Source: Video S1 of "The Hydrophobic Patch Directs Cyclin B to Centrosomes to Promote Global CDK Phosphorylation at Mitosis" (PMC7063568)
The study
The authors ask how a substrate-docking region of mitotic B-type cyclins, the hydrophobic patch, affects where cyclin-CDK sits in the cell and what it phosphorylates. Most of the work is in fission yeast; this part uses human cells.

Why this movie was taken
It is the wild-type (control) movie, paired with one of a hydrophobic-patch mutant. Human U2OS cells stably expressing γ-tubulin-eGFP (centrosome marker) were transiently transfected with wild-type cyclin B1-mCherry, so not every cell need carry the mCherry construct. Live widefield fluorescence, 40X objective, 37°C, imaging done at 24 h after transfection. The same field is shown twice in greyscale: top, γ-tubulin-eGFP; bottom, cyclin B1-mCherry. One cell is followed over a period that includes division. Images were taken every 10 min; each frame is the most in-focus slice of a z stack, judged by the γ-tubulin signal. No clock is printed. Scale bar 20 µm.

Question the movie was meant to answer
Where in the cell is wild-type cyclin B1 over time, and how does its position compare with that of the γ-tubulin-marked centrosomes?

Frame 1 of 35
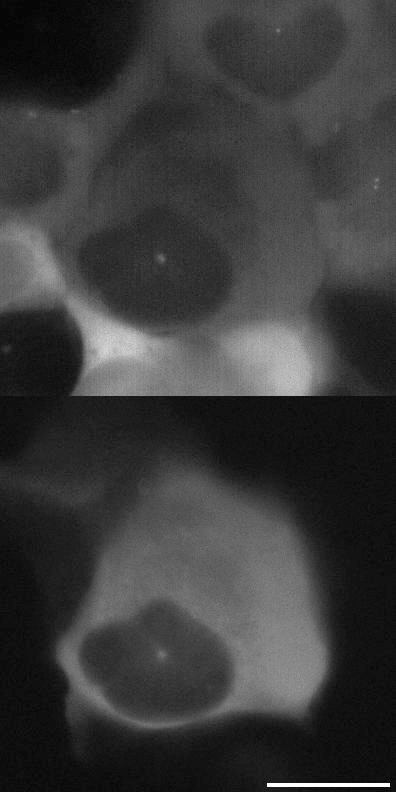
The system is a human U2OS cell approaching division, with the main mitotic trigger, cyclin B1, made visible. Cyclin B1 binds CDK1, and where the complex sits helps decide which substrates it phosphorylates. In other work, cyclin B1 shuttles but is kept cytoplasmic in interphase by CRM1-dependent nuclear export. It enters the nucleus in late prophase and is destroyed through APC/C from metaphase. Centrosomes, marked here by γ-tubulin, nucleate microtubules and become the spindle poles, and active cyclin B1-CDK1 has been detected there early in mitotic entry. The experiment asks whether wild-type cyclin B1, with its hydrophobic patch intact, concentrates at these sites, as a baseline for the patch mutant.

The cell is now in interphase: it is spread out, and its intact, lobed nucleus largely excludes cyclin B1-mCherry, which fills the cytoplasm. Accumulated cyclin suggests S or G2 phase, though transfected expression makes this uncertain. Cyclin B1 is already enriched at the centrosome, as its small focus matches the γ-tubulin spot. That spot overlies the nucleus in projection, so the centrosome probably lies above or below it, with any duplicated pair still close together. Neighbours' γ-tubulin spots have no visible mCherry counterpart, which argues against bleed-through.

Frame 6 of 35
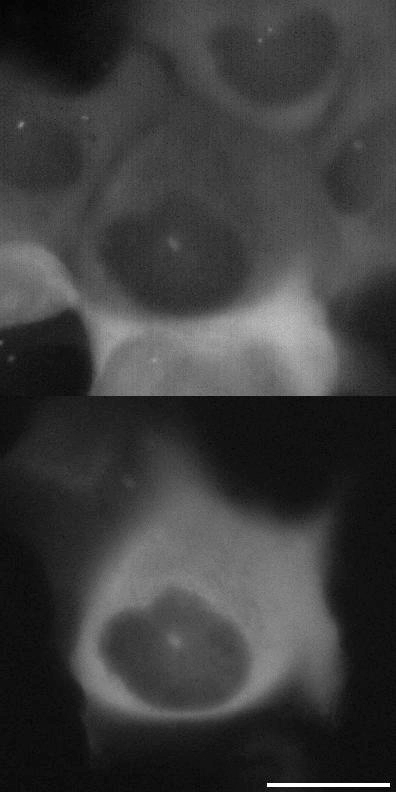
The cell stays in interphase, probably G2, and keeps cyclin B1 in the cytoplasm and at the centrosome over these 50 minutes. The nucleus still excludes most cyclin B1-mCherry and keeps its sharp border, so neither the nuclear import of late prophase nor envelope breakdown has begun.

The γ-tubulin focus, compact at first, now appears as a short bar whose orientation changes from frame to frame. This is best explained by a duplicated centrosome pair, still held close together and turning as microtubules and motors pull on it, although focus differences could contribute to its shape. The cyclin B1 focus lengthens and turns with it, so cyclin B1 follows the centrosome itself and not a fixed spot on the nucleus. In other cells, such a pair separates around mitotic entry, when the linker dissolves and Eg5 pushes the centrosomes apart; that has not visibly happened here.

The cell margin pulls in to become concave between adhesions, more like ordinary edge remodelling than mitotic rounding.

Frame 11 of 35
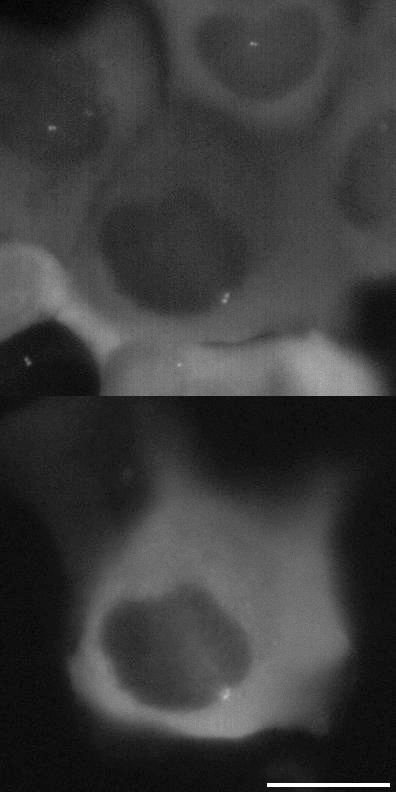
The cell is still in interphase, probably G2, but its centrosome has moved from over the nucleus to the nuclear edge. It drifts for most of the interval, then covers nearly 7 µm in the last 10 minutes. Pulling by cortical or envelope-anchored dynein on its microtubules is a likely cause, though nuclear rotation could contribute.

At the edge, γ-tubulin resolves into two dots roughly 1 µm apart, which strengthens the case for a duplicated pair. The dots travel together, so the pair still seems linked and spindle-pole separation has not begun.

Cyclin B1 moves with the pair and stands out there even against bright cytoplasm, so its enrichment is not just an effect of overlying the dark nucleus. The nucleus still excludes most cyclin B1, so bulk nuclear import has not started. Its outline looks more indented, with a faint cyclin-containing band across it. This is probably a cytoplasm-filled fold, made more visible by the focal plane following the centrosome.

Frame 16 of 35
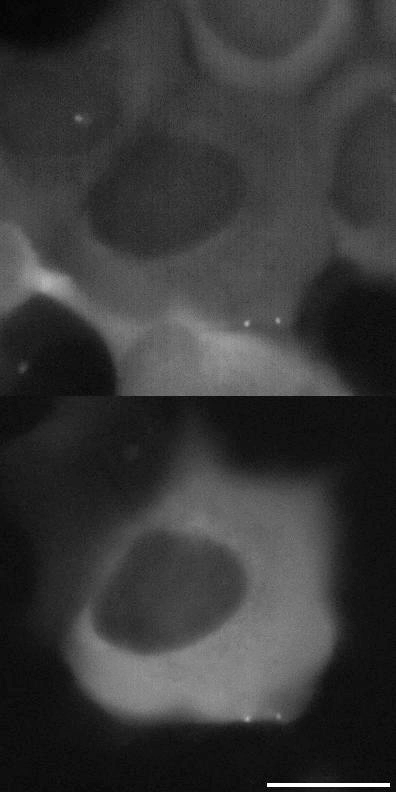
The cell has carried its centrosomes away from the nucleus to its margin, then let the pair come apart, a step toward two spindle poles. The γ-tubulin pair leaves the nuclear edge and reaches the periphery within about 30 minutes, still close together. It stays there, and now forms two foci about 5 µm apart, where only one was evident 10 minutes before. Loss of the linker between centrosomes, with Eg5 pushing or cortical dynein pulling, probably explains this, although focus may have hidden an earlier split.

Each centrosome keeps its own cyclin B1 focus, so enrichment needs neither contact with the nucleus nor a joined pair. The nucleus still excludes bulk cyclin B1, so separation has preceded nuclear import, as fits late G2.

The nucleus meanwhile shifts away from the centrosomes and becomes a smooth oval, losing its indentation and faint band. That supports a fold, perhaps maintained by centrosomal microtubules pressing or pulling on the envelope.

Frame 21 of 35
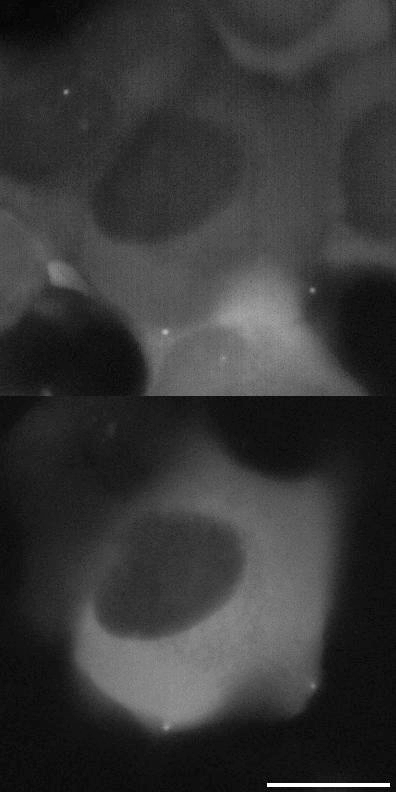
The cell is driving its two centrosomes far apart along its margin while still in interphase, probably late G2. The γ-tubulin foci separate from about 5 to 25 µm in 50 minutes, at 2-4 µm per frame at first and then nearly 9 µm in the last 10 minutes. They move in opposite directions along the periphery, not around the nucleus. Cortical dynein pulling on astral microtubules probably contributes, as Eg5 pushing needs overlapping microtubules between the poles and may be weaker at this distance. The steady separation makes a mere focus effect unlikely.

Cyclin B1 stays on both centrosomes, whereas a neighbour's γ-tubulin spot nearby has no clear mCherry partner. The nucleus remains sharply bordered and excludes most cyclin B1, and the cell has not rounded, so wide separation still precedes nuclear import.

Between the centrosomes, cyclin B1 signal fades where a GFP-bright neighbour extends into the same area, probably overlapping and thinning or displacing this cell's edge.

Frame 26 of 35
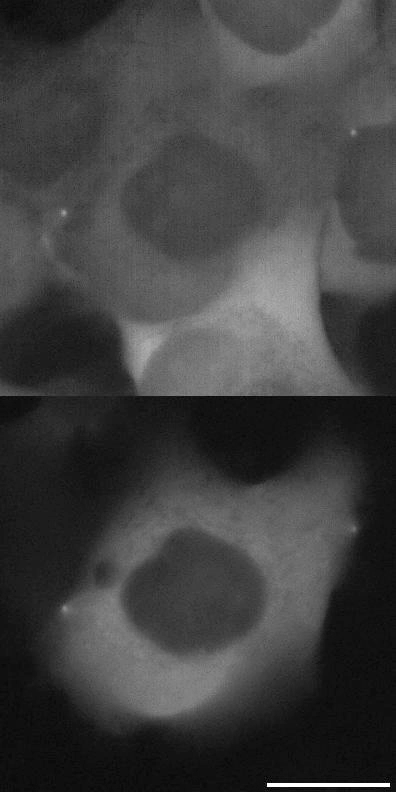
The cell has now placed its two centrosomes on opposite sides of the nucleus, though still in interphase and probably late G2. Their γ-tubulin foci separate from about 25 to 49 µm, at roughly 4-7 µm per frame and then about 3 µm in the last 10 minutes, when one stops and only the other advances. Both stay near the margin, so cortical pulling, probably by dynein on astral microtubules, could explain the continued travel. Eg5 sliding seems harder across such a gap and around a nucleus, but no motor is visible here. In other U2OS cells, dynein depletion left centrosome spacing at envelope breakdown unchanged, and Eg5 helped push centrosomes off the nucleus when the envelope adaptor BICD2 was lost [PMC2850381]. The slowing may mean each is nearing a balance of forces.

Each centrosome keeps its cyclin B1 focus throughout, so the enrichment holds across the cell's width.

The nucleus moves several micrometres toward the space between them and becomes rounder and slightly angular, perhaps as the microtubule forces on it change. Its border stays sharp and excludes bulk cyclin B1, and the cell remains spread, so import and rounding have not begun.

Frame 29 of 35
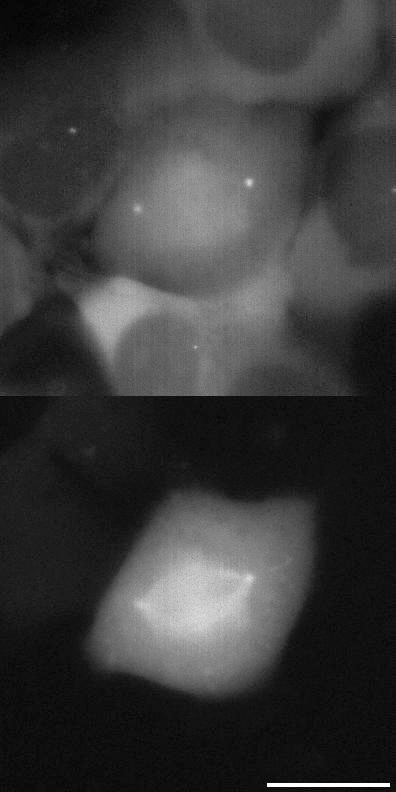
The cell has entered mitosis and built a spindle, with cyclin B1 on its poles and fibres. Little changes for 10 minutes. Then, within one frame interval, the centrosomes return from the margin to flank the nucleus, going from about 46 to 22 µm apart, and nuclear exclusion of cyclin B1 is lost. Inward pulling probably replaces outward forces; in other U2OS cells, dynein holds prophase centrosomes at the nuclear envelope [PMC2850381]. Both γ-tubulin foci also roughly double in intensity, while their cyclin B1 foci gain only about 30-50%. This fits centrosome maturation, in which Plk1 activity recruits extra γ-tubulin at G2/M [PMC2695007], although sharper focus may contribute.

Cyclin B1 over the nucleus rises from about half the signal of nearby cytoplasm to about 1.2 times it, whereas γ-tubulin-eGFP only nearly evens out and still leaves a faint nuclear outline. Thickness affects both proteins alike, so this favours late-prophase import of cyclin B1, though the envelope may already be leaking.

Ten minutes later the nuclear border is gone and the poles are about 19 µm apart, suggesting prometaphase. Cyclin B1 marks fibres converging on the γ-tubulin foci, probably microtubule-bound. The cell is retracting and still angular. Its thickening can brighten both channels, but not draw those fibres. Cyclin B1 remains abundant, so bulk destruction has not started.

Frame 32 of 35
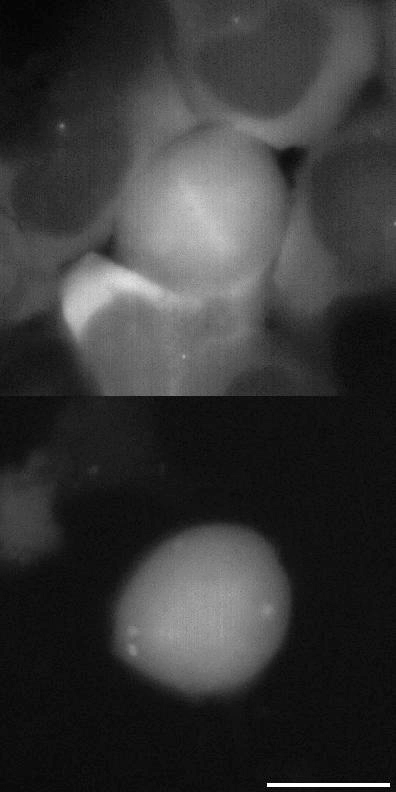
The cell completes its bipolar spindle, reaches a metaphase-like state and then probably starts destroying cyclin B1. Within 10 minutes the γ-tubulin poles draw in to about 16 µm apart and their axis turns by roughly 30°. A GFP-bright band appears across that axis. It probably marks aligned chromosomes, although γ-tubulin-eGFP is not a chromatin marker.

Cyclin B1 fills the spindle, with local peaks at the poles and a slightly brighter centre that includes the band; it may therefore also be on chromosomes, as in other work [PMC3594322]. The spindle stays bright for another 10 minutes as the γ-tubulin foci blur out of focus. Then, within one interval, cyclin B1 loses its spindle and band pattern and falls by about 30% across the cell. The GFP band remains as distinct as before, so defocus alone is a poor explanation. APC/C-Cdc20 degradation fits better; in other human cells, the chromosome, spindle and centrosome pools disappear before the cytoplasmic one [PMC11445581]. The single band shows no chromosome separation, so anaphase is not yet evident.

Peripheral cyclin B1 spots, already present before the loss, lack γ-tubulin partners and are probably not centrosomes. The cell has meanwhile lost its corners and rounded.

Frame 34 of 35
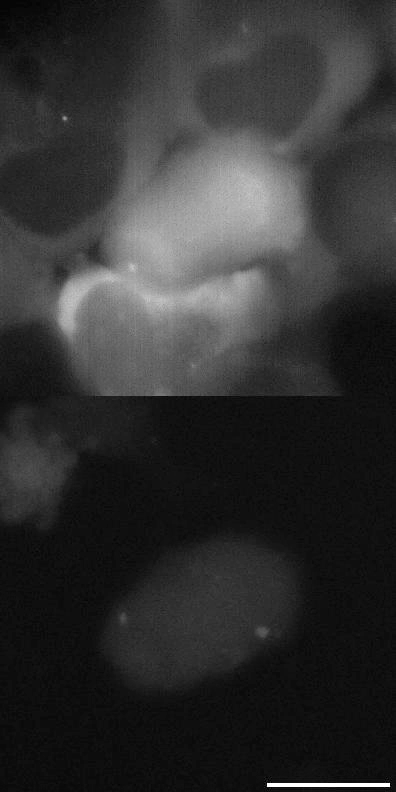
The cell is destroying its cyclin B1 and leaving metaphase, probably through anaphase. Total cyclin B1-mCherry falls by about 40% in the first 10 minutes and just over half in the next, across the whole cell, while γ-tubulin-eGFP stays bright and mCherry-positive neighbours do not fade comparably. That argues against defocus or bleaching and strengthens the case for APC/C-driven proteolysis. The GFP band is still single after the first drop, so destruction began before visible chromosome separation, as expected if falling CDK1 activity helps permit anaphase.

In the next interval the band disappears and the cell lengthens across its former plane, while the visible γ-tubulin pole moves about 4 µm toward the cell end. This fits anaphase spindle elongation, though chromosomes are unlabelled and the second pole is not clear. One flank is indented, possibly an early furrow, but an overlapping neighbour makes this uncertain.

The visible centrosome now has no matching cyclin B1 focus. The surviving cyclin B1 spots lie elsewhere and do not fade with the rest, perhaps as aggregates or vesicles that resist degradation.

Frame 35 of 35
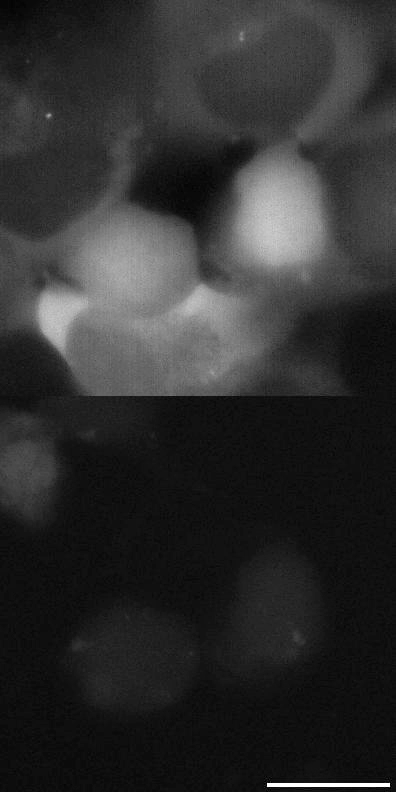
The cell has divided: cytokinesis splits its cytoplasm into two rounded daughters about 25 µm apart, lying along the axis of the earlier elongation. This strengthens the reading of the previous interval as anaphase. An actomyosin ring, positioned by the spindle midzone, probably drove the furrow inward within these 10 minutes. A dark gap now separates most of the facing sides, but a thin bridge could remain, so abscission cannot be judged.

Cyclin B1-mCherry dims further and is similarly faint in both daughters, while γ-tubulin-eGFP stays bright, consistent with continued APC/C-driven destruction and mitotic exit. Neither daughter shows a clear cyclin-excluding nucleus yet, nor a distinct γ-tubulin focus; the centrosomes are probably out of focus or masked by the bright, thick cytoplasm. Each daughter inherits residual cyclin B1 spots, still without clear γ-tubulin partners.

Across the movie, cyclin B1 accompanies the centrosomes through interphase, marks poles and spindle in mitosis, then largely disappears before division finishes.

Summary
Cyclin B1 partners CDK1, and its location helps decide which proteins the kinase reaches. From 0 to 260 min, the cell is in interphase, probably S or G2: its nucleus excludes cyclin B1-mCherry, which fills the cytoplasm and concentrates at the γ-tubulin-marked centrosome. The probably duplicated pair leaves the nucleus after about 100 min, splits at the cell margin by 150 min, and lies about 49 µm apart at 250 min, perhaps pulled by cortical dynein.

At 270 min, the centrosomes return to flank the nucleus, their γ-tubulin signal roughly doubles, and cyclin B1 fills the nuclear area to about 1.2 times the nearby cytoplasm. At 280 min, the nuclear border is gone and cyclin B1 marks spindle poles and fibres. The spindle reaches a metaphase-like state at 290-300 min. Cyclin B1 leaves it and dims from 310 min, best explained by APC/C-driven degradation. This starts before the single GFP band, probably the chromosome plate, disappears at 330 min as the cell elongates. Two daughters with little cyclin B1 are present at 340 min.

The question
Wild-type cyclin B1 is cytoplasmic and centrosomal in interphase, then on spindle poles and fibres, then largely lost. Its foci coincide with γ-tubulin over the nucleus (frame 1), at its edge (frame 11) and at both separated centrosomes (frames 16-26), so enrichment precedes bulk nuclear import. Frames 29-31 show the spindle pattern, and frames 32-35 its loss.

The movie answers clearly for interphase and early mitosis in this cell. It answers only partly for nuclear import: cyclin B1 overtakes γ-tubulin-eGFP in the nuclear area (frame 28), which favours import, but 10-minute sampling cannot exclude envelope leakage. Late-mitotic centrosomes are often unclear. One cell with transfected cyclin cannot establish generality. In the companion movie, probably the patch mutant, the followed cell shows no measurable cyclin B1 enrichment at its γ-tubulin foci before envelope breakdown, as expected if the patch is needed there.

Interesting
1. The centrosomes travel to opposite margins and return within one interval, as γ-tubulin brightens on them and nuclear exclusion of cyclin B1 ends. Rising CDK1 and Plk1 activity may both mature the centrosomes and switch dynein pulling to the nuclear envelope. The movement is clear, the cause a guess. Test with a CDK1 activity sensor and depletion of the envelope dynein adaptors BICD2 or CENP-F.

2. The nucleus loses its indentation and fold as the centrosomes leave. Centrosomal microtubules may have deformed it, but nuclear rotation or focus could contribute; confidence is low to moderate. Test with labelled lamin, three-dimensional imaging, and brief nocodazole treatment or centrosome ablation.

3. Cyclin B1 spots without clear γ-tubulin partners are visible by frame 30, keep their brightness through bulk degradation and enter both daughters (frames 30-35). Similar spots appear in the companion movie, so they probably do not need the patch. They could be a protected pool, overexpression aggregates, or lysosomes retaining stable mCherry. Their persistence is fairly certain, their identity unknown. Test with endogenously tagged cyclin B1, a lysosome marker, and antibody staining for cyclin B1 itself.

